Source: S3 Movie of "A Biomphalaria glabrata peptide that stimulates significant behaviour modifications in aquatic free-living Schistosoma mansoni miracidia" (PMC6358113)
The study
The authors collect water conditioned by snails (SCW), add it or parts of it to free-swimming miracidia, the parasite larvae that infect snails, and film how they swim.

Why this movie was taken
It is a comparison test using SCW from another freshwater snail, Oncomelania quadrasi, a host of Schistosoma japonicum but not of S. mansoni. About 30 miracidia (Puerto Rican strain, about 2 h after hatching) swim in spring water in a Petri dish; 2 µl of test solution is put in the central area. Single panel, transmitted light on an inverted microscope, no fluorescent marker. The paper does not explain the red patch in the first frame. The stated field of view is 2.500 × 1.875 mm. Assays were recorded at 25 frames per second for 1 min before and 1 min after addition; the caption says this is after addition, played at 4x speed. No clock or scale bar is visible in the two frames seen.

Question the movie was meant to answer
How do S. mansoni miracidia swim after Oncomelania quadrasi SCW is added, and does their movement change during the film?

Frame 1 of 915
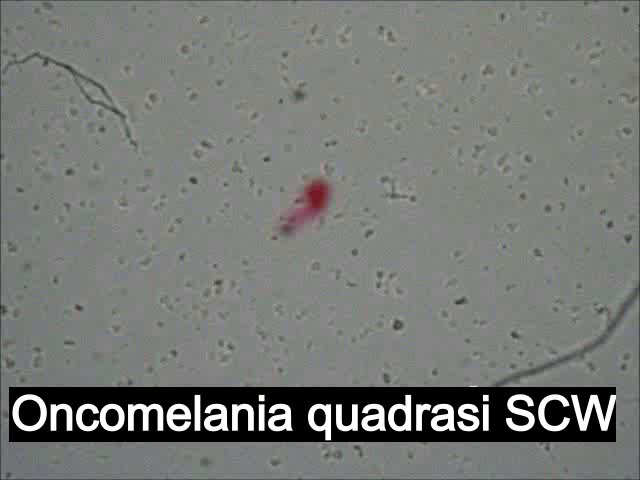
The system is the host-finding swimming of the *Schistosoma mansoni* miracidium, a non-feeding larva that must reach a suitable snail within hours, before its stored glycogen runs out. Ciliated epidermal plates drive it through the water, while body-wall muscles and a small nervous system, fed by anterior sensory endings, steer it. In other work, miracidia swim fast and fairly straight in plain water, then turn more often, circle and linger when they sense host-snail molecules, which keeps them near the source. Here they meet water conditioned by *Oncomelania quadrasi*, which hosts *S. japonicum* but not *S. mansoni*. The test asks whether that search response needs cues specific to a compatible host or can be triggered by molecules shared among snails.

At the start, no miracidium can be identified with confidence: at the stated scale a larva roughly 150 µm long should stand out clearly, but I see only much smaller specks and thread-like material, probably debris. With about 30 larvae spread through a whole dish, an empty central field is plausible and does not show avoidance. The coloured central patch is unexplained, possibly a target mark, and cannot be read as the spread of the snail water. One still cannot show speed or turning, so any response remains open.

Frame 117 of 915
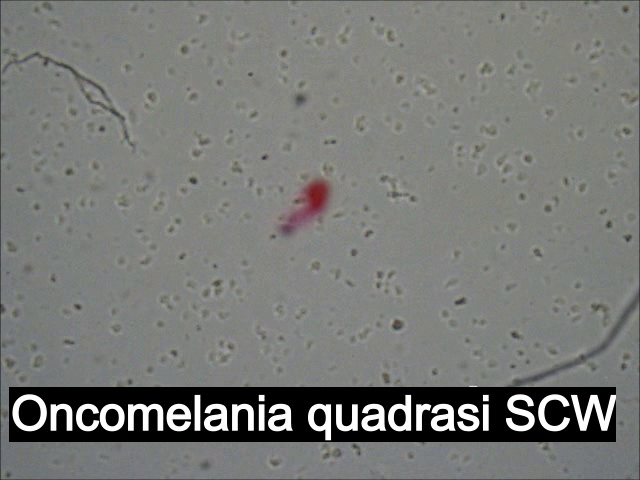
Miracidia are cruising through the field in fast, nearly straight runs and none stays. At least three pass in this interval. One crosses about 0.4 mm from the central mark, a second runs along the outer part of the field more than a millimetre away, and a third is caught once as it leaves. Each is a slim body about 130–150 µm long, motion during the exposure included, which fits a larva stretched out for swimming. At 4x speed and 25–30 frames per second playback, the two tracked larvae cover roughly 1.8–2.5 mm per second, close to the 2.2–2.4 mm per second reported for freshly hatched *S. mansoni* miracidia in spring water (PMC3040701). The settled specks do not shift, and no likely current would move single bodies this fast in different directions, so their own cilia drive them.

A larva holding a search response would turn back and be seen again nearby, and none does. Whether any of them has met snail water cannot be told from these frames. The central patch neither spreads nor fades, which supports a fixed mark rather than diffusing solution.

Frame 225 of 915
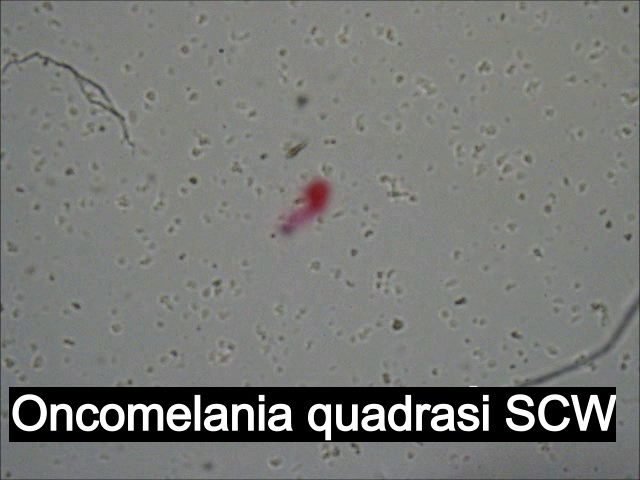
Miracidia keep crossing the field at cruising speed, and one is now passing about 0.2 mm from the mark, where the snail water was meant to be placed. Four larvae visit in this interval. One runs past the mark about 0.3 mm away, one crosses farther out, one clips the edge, and the present larva comes in from the far side on a slightly bending course. The two that cross mid-interval cover roughly 2–2.6 mm per second; the present one is a little slower, about 1.5–1.8 mm per second. Its somewhat shorter outline could reflect a tilted body or slight shortening by body-wall muscles; one view cannot separate these.

The neighbouring debris has not shifted, so ciliary beating brought the larvae in. Each earlier visitor stayed less than about a second and left without turning back, so nothing shows larvae gathering. Random straight swimming would bring larvae this close to the mark from time to time, so the present approach does not show attraction. The useful test is whether this one turns back and lingers, or leaves.

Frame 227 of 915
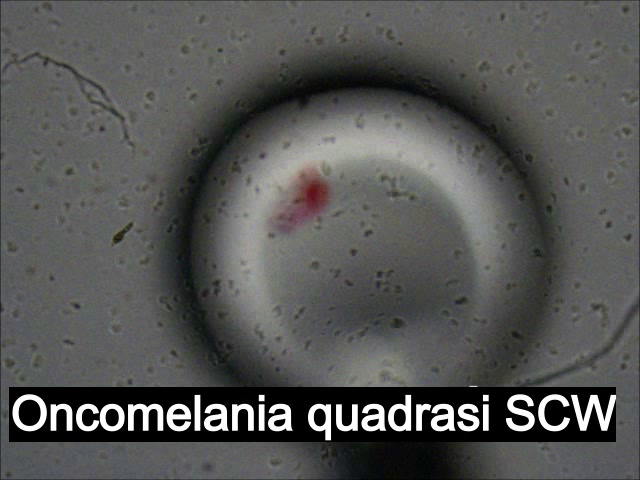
The snail water is probably only now being delivered: a round, refracting meniscus about 1.4 mm across, with a dark shaft-like shadow leading away from it, fits a pipette tip or drop touching the surface over the mark. If so, the earlier frames show baseline swimming before the test solution arrived, not a response to it, despite the caption.

The miracidium near the mark has most likely cruised away, as a similar body now lies about 750 µm off, just outside the meniscus. Its displacement follows its previous body axis, as expected of cilia driving a nearly straight run, and its present tilt suggests at most a modest turn. The course was set before the meniscus appeared, so it does not show repulsion by snail molecules, though mechanical disturbance could have altered its last stretch. Settled debris outside the meniscus keeps its place, arguing against a current sweeping the larva along.

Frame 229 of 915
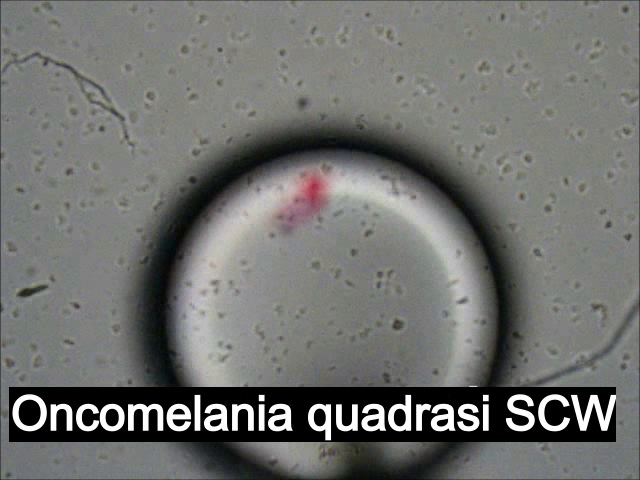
The miracidium keeps swimming outward from the marked centre while bending its course gently, which fits ongoing cruising rather than a search response. Probably the same larva now lies about 420 µm farther out, and its body axis has rotated by roughly 30°. Its path falls between the old and new headings, as expected of a shallow arc driven by cilia and steered by slight body-wall bending. It also looks a little longer, about 120 µm, consistent with an extended swimming posture, though tilt could explain this.

The meniscus has shifted by roughly 250 µm and its edge is sharper, so the tip or drop is probably still being moved. Settled debris outside it stays in place, so bulk flow is unlikely to have carried the larva. The coloured patch also stays put, supporting a mark on the dish. Snail molecules have probably had too little time to diffuse this far, so the bend is not evidence of sensing them.

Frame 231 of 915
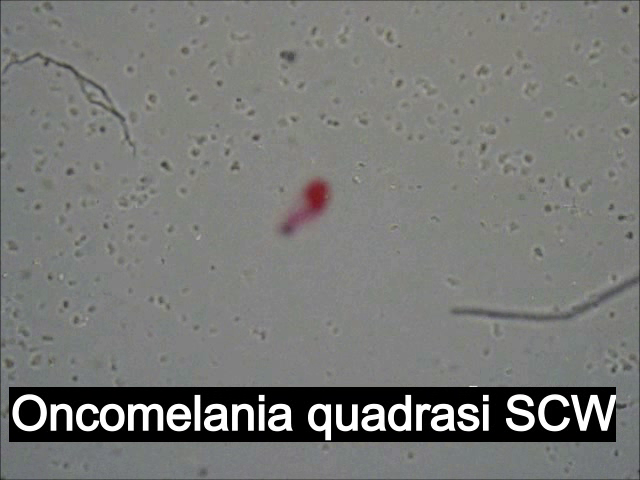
The snail water has probably now been delivered, so from here the film can begin to test a chemical response. The meniscus has gone and a zone roughly 1 mm across around the mark has lost most of its settled debris. The thread on one side has also changed position and now reaches further toward the centre. Debris near the field's edge and the opposite thread hardly move, so the disturbance was local. An expelled drop or withdrawing tip would do this; nothing suggests that the larvae cleared it.

The miracidium is no longer visible. It was within about 150 µm of the field's edge and heading outward, so its cilia most likely carried it out of view in one more short stretch. Its exit is not repulsion by snail molecules, though a push from the flow cannot be excluded. Any turning in the next moments could be mechanical as well as chemosensory, because the flow carries the molecules outward while also shearing passing larvae.

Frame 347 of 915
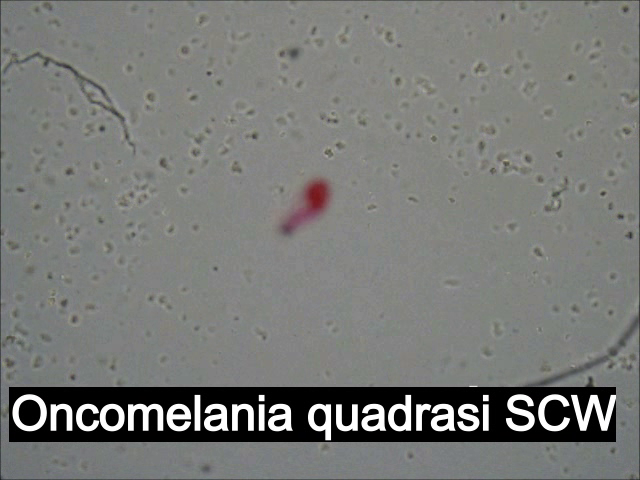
No miracidium gathers around the marked centre after the probable delivery, and none is even seen to cross, so nothing suggests that *O. quadrasi* water is drawing or holding larvae. The view stays still for roughly 15–18 seconds of real time, and at intervals of about 0.3 s no larva-sized body moves through the visible field. At the visit rate before delivery, three or four would have been expected. Chance remains possible with so few larvae, and the expelled drop may have pushed nearby larvae away, so this lull is not evidence of repulsion by snail molecules.

The mechanical disturbance is fading. The thread swings back from the centre in shrinking steps before slipping under the label, which fits elastic recoil or a decaying flow around passive debris, not a live worm. The centre stays largely cleared while most debris elsewhere keeps its place. Turning by a larva arriving from here on would be less easily blamed on flow.

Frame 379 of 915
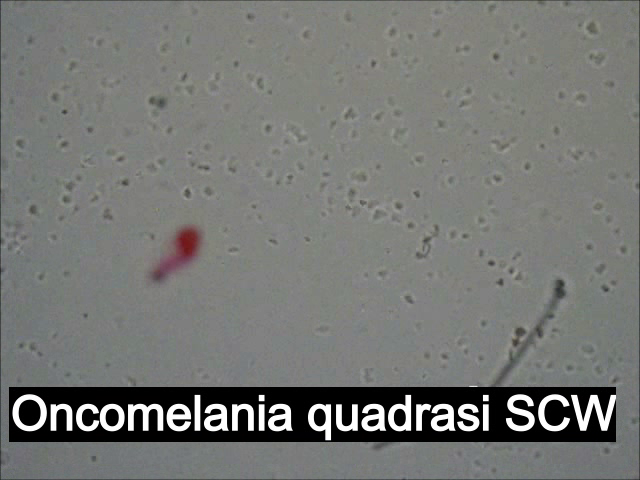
No miracidium is identifiable as the view sweeps more than a millimetre away from the marked centre and most of the way back, so *O. quadrasi* water still shows no visible gathering of larvae. The dish has been moved relative to the optics: the mark, settled debris and thread all travel together and end about 0.5 mm from their earlier place. Neither ciliary swimming nor local flow would do that. A faint elongated body comes into view during the sweep, but it is about 370 µm long, too long for a miracidium, and keeps its place relative to the debris, so it is probably another fibre.

The sweep may be the operator searching for larvae, which is a guess. I said later turning would be less easily blamed on flow, but moving the dish may have stirred the water again and spread the snail molecules. Any larval track must now be read against the mark, which clearly travels with the dish.

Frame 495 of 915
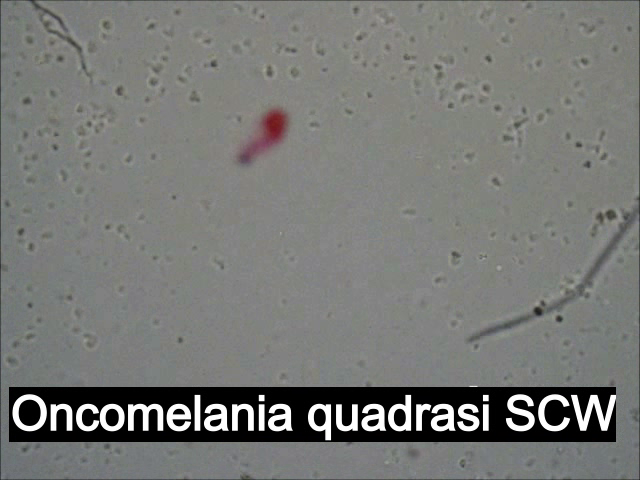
Two kinds of swimming appear together far from the mark: a dark, bent body turns over and over on almost the same spot while a slender miracidium races past it. The bent body, probably a shortened or curved miracidium, is 60–110 µm long and is followed for about 4.5–5.5 seconds of real time. Measured against settled debris, it creeps at about 0.2 mm per second, its axis swinging repeatedly as its path weaves over about 0.1 mm, and it ends only 0.6 mm from where it began. Neighbouring debris keeps formation, so it moves itself, probably by weak or misdirected ciliary beating with body-wall muscles bending it. The slender larva, about 125 µm long, runs roughly 4 mm almost straight at about 2 mm per second.

Both are seen well away from the treated spot, the bent one about 3.5 mm off, so exposure to snail water is unknown. Because one larva cruises while its neighbour tumbles in the same region, the turning probably reflects that individual's state rather than a cue shared by all; a damaged larva or another small animal is also possible. A tapered body nearby keeps its place among the debris and does not swim. When the view returns to the mark, no larva is there.

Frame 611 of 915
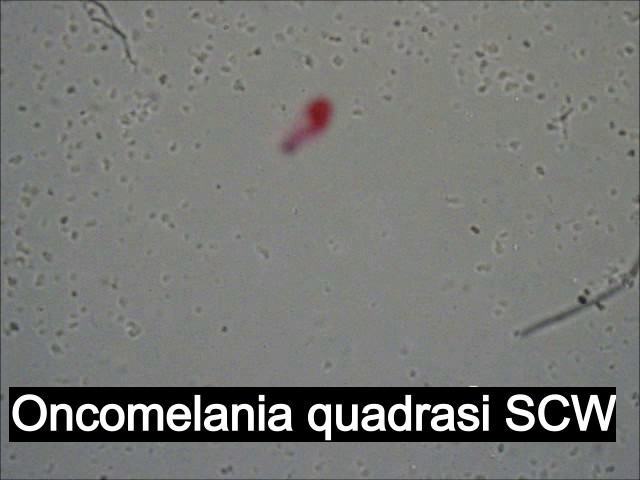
Swimmers return to the treated area but do not gather at the mark. One slender miracidium, roughly 110–150 µm long, comes within about 0.4 mm of the mark at about 1.3–1.6 mm per second. It then changes heading by roughly 70° while out of sight and leaves, so its course curves but does not circle back.

A second, plumper body 75–105 µm long glides past the branched thread, never nearer than about 0.8 mm. It stays in view for about 3 seconds because it is slow, about 0.6 mm per second, and its path is nearly straight. It could be a miracidium shortened by its body-wall muscles, but its oval outline and two fine projections at one end also fit another small animal, such as a rotifer, so it should not be counted as a slowed larva. The water is almost still then, so it propels itself. In other work *S. mansoni* larvae slow down and turn more in host-snail water (PMC9652980); one curved passage fits that only weakly, since a single turn can be spontaneous.

The dish is afterwards moved so that the mark leaves view for a moment, and one larva is glimpsed outside the treated area. No larva is near the mark when it returns.

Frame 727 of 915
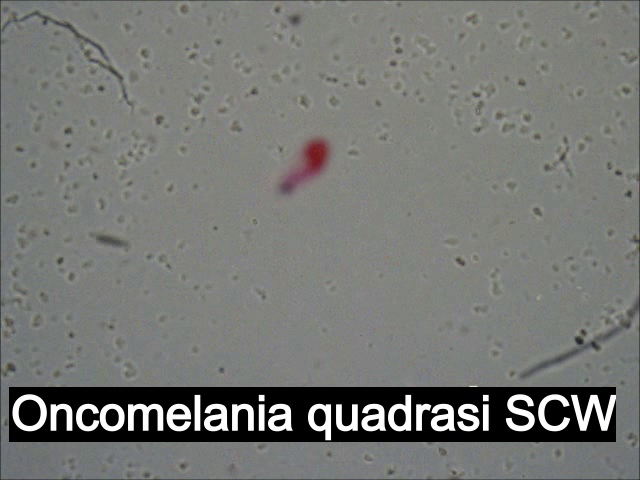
Miracidia cross the treated area without collecting at the mark, but not all of them swim alike. Two slender larvae, about 150 µm long with motion smear, run past at roughly 2–2.6 mm per second. One passes about 0.4 mm and the other about 0.5 mm from the mark, and both leave on nearly straight courses. The present body is the second of these, seen at four successive steps as it crosses the cleared zone.

Between the two fast runs, a dark, flask-shaped body 90–110 µm long enters near the thick fibre. It slows to about 0.6–1 mm per second and swings its course by nearly 100° within about 1.5 seconds, if the body that reappears beyond the hidden strip is the same one. Its narrow neck and broad rear fit a miracidium shortening and bending by its body-wall muscles during a turn. It lies about 0.9 mm from the mark and then leaves, so it turns without being retained.

The dish has been still and settled debris holds its place, so active swimming explains all three. Straight runs through the zone most likely to hold snail water argue against a general search response; the one turning larva could be responding locally or reorienting by chance.

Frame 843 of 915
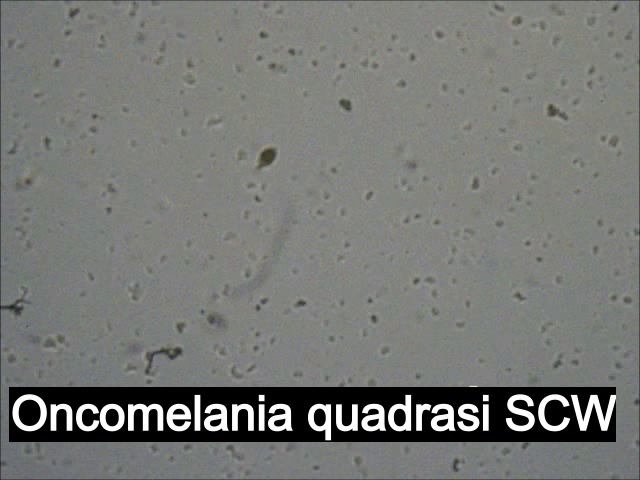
The elongated larva has swum out of the treated area, and a second miracidium turns near the thick fibre just after it. That one is a dark body about 70–90 µm long, probably shortened by its body-wall muscles. It moves at about 1–1.5 mm per second and swings its course by nearly 50° more than a millimetre from the mark before it is lost against the fibre. The two visits again fit passage, with some turning, rather than retention by *O. quadrasi* water.

The dish is then moved well beyond the mark, and dark tapered bodies come into view, but none of them swims. A club-shaped one about 110 µm long keeps its place beside the same fibres for about 3 seconds, and it lay with the same neighbours when this region was passed earlier. Plumper ones, about 95 µm long and pointed at one end, also stay fixed among the settled debris. A cruising larva would have crossed the field many times over in that time. They may be resting, damaged or dead larvae, or debris; their shape alone is not evidence of a live miracidium. With the mark out of view, exposure to snail molecules is unknown.

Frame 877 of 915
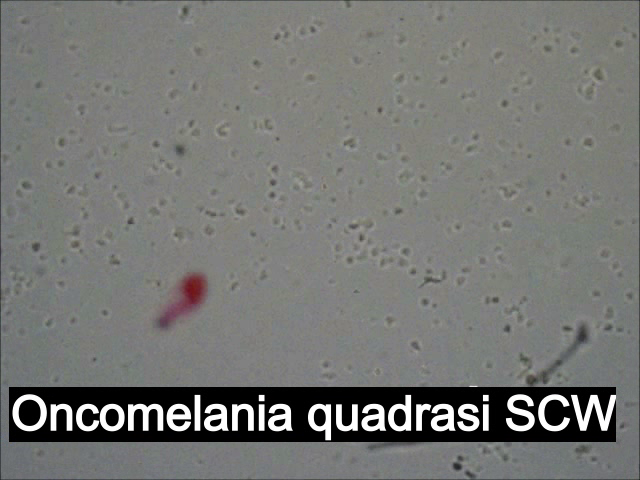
A miracidium is cruising fast and nearly straight away from the mark, the opposite of a sustained search response. An elongated body about 140–150 µm long covers roughly 2.2 mm in under a second of real time, its course bending only slightly. Its speed, at least 2 mm per second, is close to the 2.2–2.4 mm per second reported for freshly hatched miracidia in spring water (PMC3040701). A compact dark body about 65 µm long then appears ahead on the same line and hardly advances for a moment, and an elongated larva next leaves that spot at about 2 mm per second, heading about 30° off. If these are one larva, it shortened or tilted, slowed briefly and ran on, as ciliary cruising broken by a short body-wall-muscle turn would look; two larvae cannot be excluded. The operator probably moved the dish to follow it, then lost it.

This happens away from the mark, so exposure to *O. quadrasi* molecules is unknown. A later plump body, about 70 µm long, holds its place among the debris and does not swim. When the mark returns, its surroundings are still largely cleared of debris and no larva is recognisable there, so retention remains undetected.

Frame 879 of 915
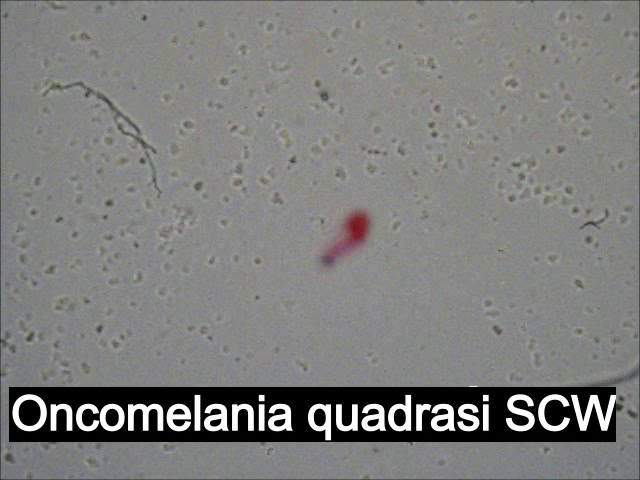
No miracidium is circling or resting near the mark, so *O. quadrasi* water still shows no visible retention. At 25–30 frames per second and 4x playback, this step spans only about 0.3 s of real time. A larva cruising at the earlier 2 mm per second would cover roughly 0.6 mm, so one turning tightly beside the mark should appear in both frames, but none is recognisable in either. That covers only a moment, and the label still hides part of the view.

The only motion is passive. The mark, settled debris and small branched fibre shift together by about 0.7 mm, so the dish has been moved again. One blurred speck ends roughly 90 µm behind its neighbours, probably because it is suspended in water that lags the moving dish, rather than swimming. Repositioning may therefore shear and mix dissolved snail molecules even while settled particles, including those bordering the cleared zone, keep their arrangement.

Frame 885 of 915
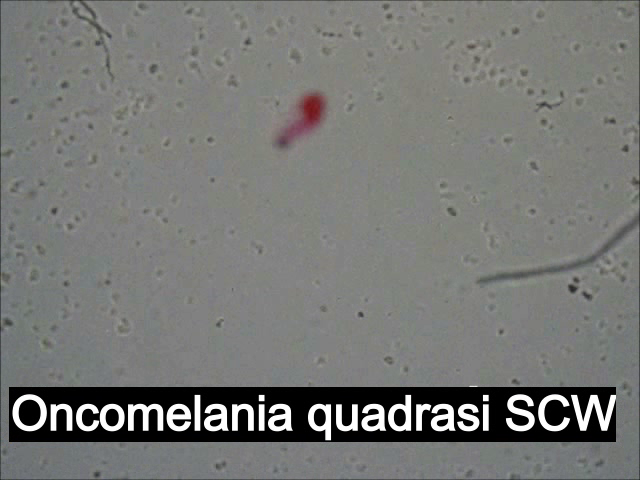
The treated area still holds no recognisable miracidium, so *O. quadrasi* water again shows no retention. The dish moves slightly one way, then back by about 0.7 mm, and stops. This exposes the strip near the thick fibre that the label had hidden, and it holds only the fibre tip and debris. A larva circling there is therefore not what we were missing, though the label now covers new ground. The step lasts about a second of real time, and at intervals of about 0.3 s within it no larva crosses the visible field.

The cleared zone also looks lopsided: debris begins close to the mark on the branched-fibre side but stays sparse for at least half a millimetre on the opposite side. The delivery jet probably pushed that way, so the snail water may have been strongest beside the mark rather than over it.

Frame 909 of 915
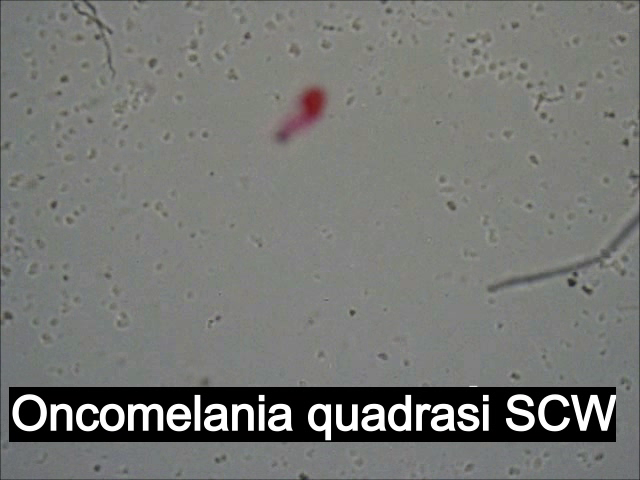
No miracidium enters or lingers in the visible treated area as the film nears its end, so *O. quadrasi* water still shows no retention. The dish is almost still for an estimated 3–4 seconds of real time, making this a better test than the earlier moving views. A larva circling tightly beside the mark, or in the cleared zone where the jet may have carried the snail water, should show up repeatedly, but none is recognisable.

The thick fibre moves passively: its free end swings about 70 µm against settled debris, quickly at first, then almost stops. That fits relaxation after the last dish movement, with the water calming around it. Its other parts and the debris largely hold their places.

Overall, the visits since delivery are brief crossings, several of them straight and at full cruising speed, with a few slower turns and none ending near the mark. They do not exclude a mild change in turning, because the larvae are few and their exposure is unknown.

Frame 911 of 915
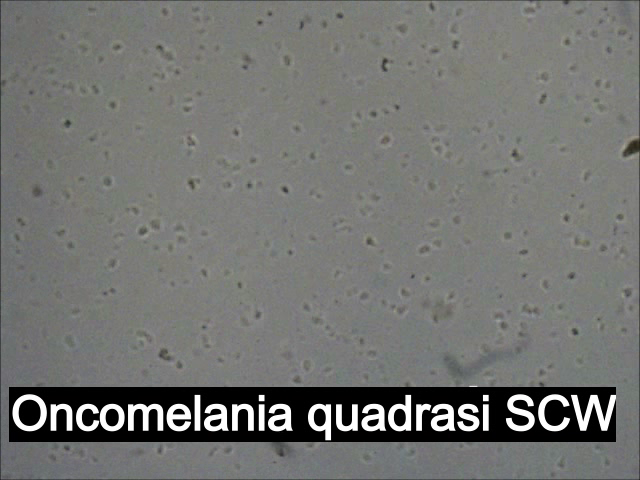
A dark, tapered body lies at the limit of the field, away from the treated centre, and it adds no evidence of a response to *O. quadrasi* water. It shows at least 80 µm before the field cuts it off and is denser and smoother than the settled debris. It is most likely not a new arrival: the arrangement of settled debris shows that this region was passed some 11–13 seconds of real time earlier, when a similar tapered body lay motionless about 0.1 mm from here. A live larva cruising at 2 mm per second would have covered more than 20 mm in that time, so this is either a larva that is not swimming or debris. The taper could be a larva's narrow anterior end, but no cilia are resolved.

The mark and the thick fibre have both left view within an estimated 0.3 s, so the dish was moved fast by more than a millimetre, or the recording was cut. Debris here is dense, unlike the cleared zone. Retention near the mark is untested here.

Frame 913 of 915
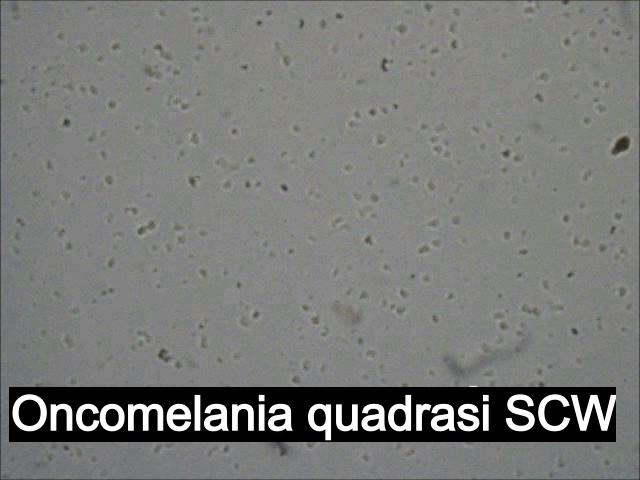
The dark, tapered body now in full view moves with the water rather than swimming. It is pear-shaped, about 95–100 µm long with one narrow end, as a larva shortened by its body-wall muscles would look, though dense debris could too. In roughly 0.3 s of real time it shifts about 45 µm past settled debris, far slower than the 2 mm per second cruise, and its axis barely turns.

A blurred particle suspended off the bottom travels about 350 µm the same way, over 1 mm per second, probably because the water is still moving after the dish stopped. Slower flow near the floor could therefore carry the body. Such pushes could also account for the roughly 0.1 mm by which it differs from its place some 11–13 seconds earlier. Weak ciliary beating could add to the motion but is not needed to explain it. Exposure here remains unknown, so this slow movement shows no response to *O. quadrasi* water.

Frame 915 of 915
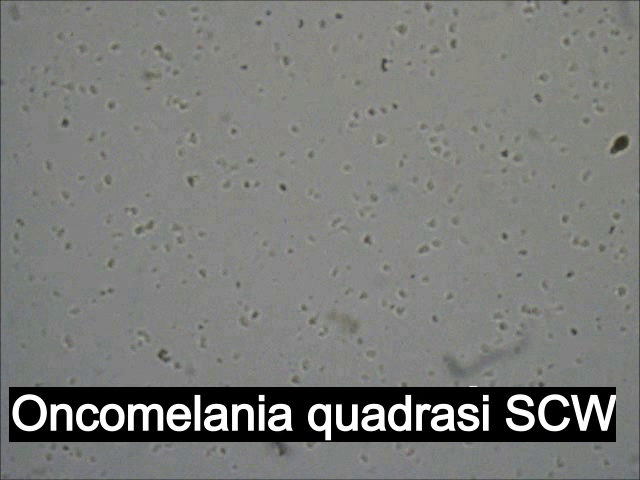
The tapered body has stopped moving along with the water around it, which weakens the case for a swimming miracidium further. It keeps its shape and axis and stays within about 5 µm of its place among the settled debris over an estimated 0.3 s, while suspended particles have almost stopped. A body that halts as the flow dies, and that has barely left its spot in more than ten seconds, was carried rather than driven by cilia. A resting, damaged or dead larva remains possible, but so does dense debris.

The film ends without a larva seen circling or collecting near the mark. Fast, nearly straight crossings both before and after delivery suggest that *S. mansoni* larvae kept cruising after *O. quadrasi* water was added. A few slower, shortened or turning bodies appeared only afterwards, but most were far from the mark or of doubtful identity, so they do not amount to a search response. Few larvae, unknown exposure and a moving dish leave a mild change in turning or speed open.

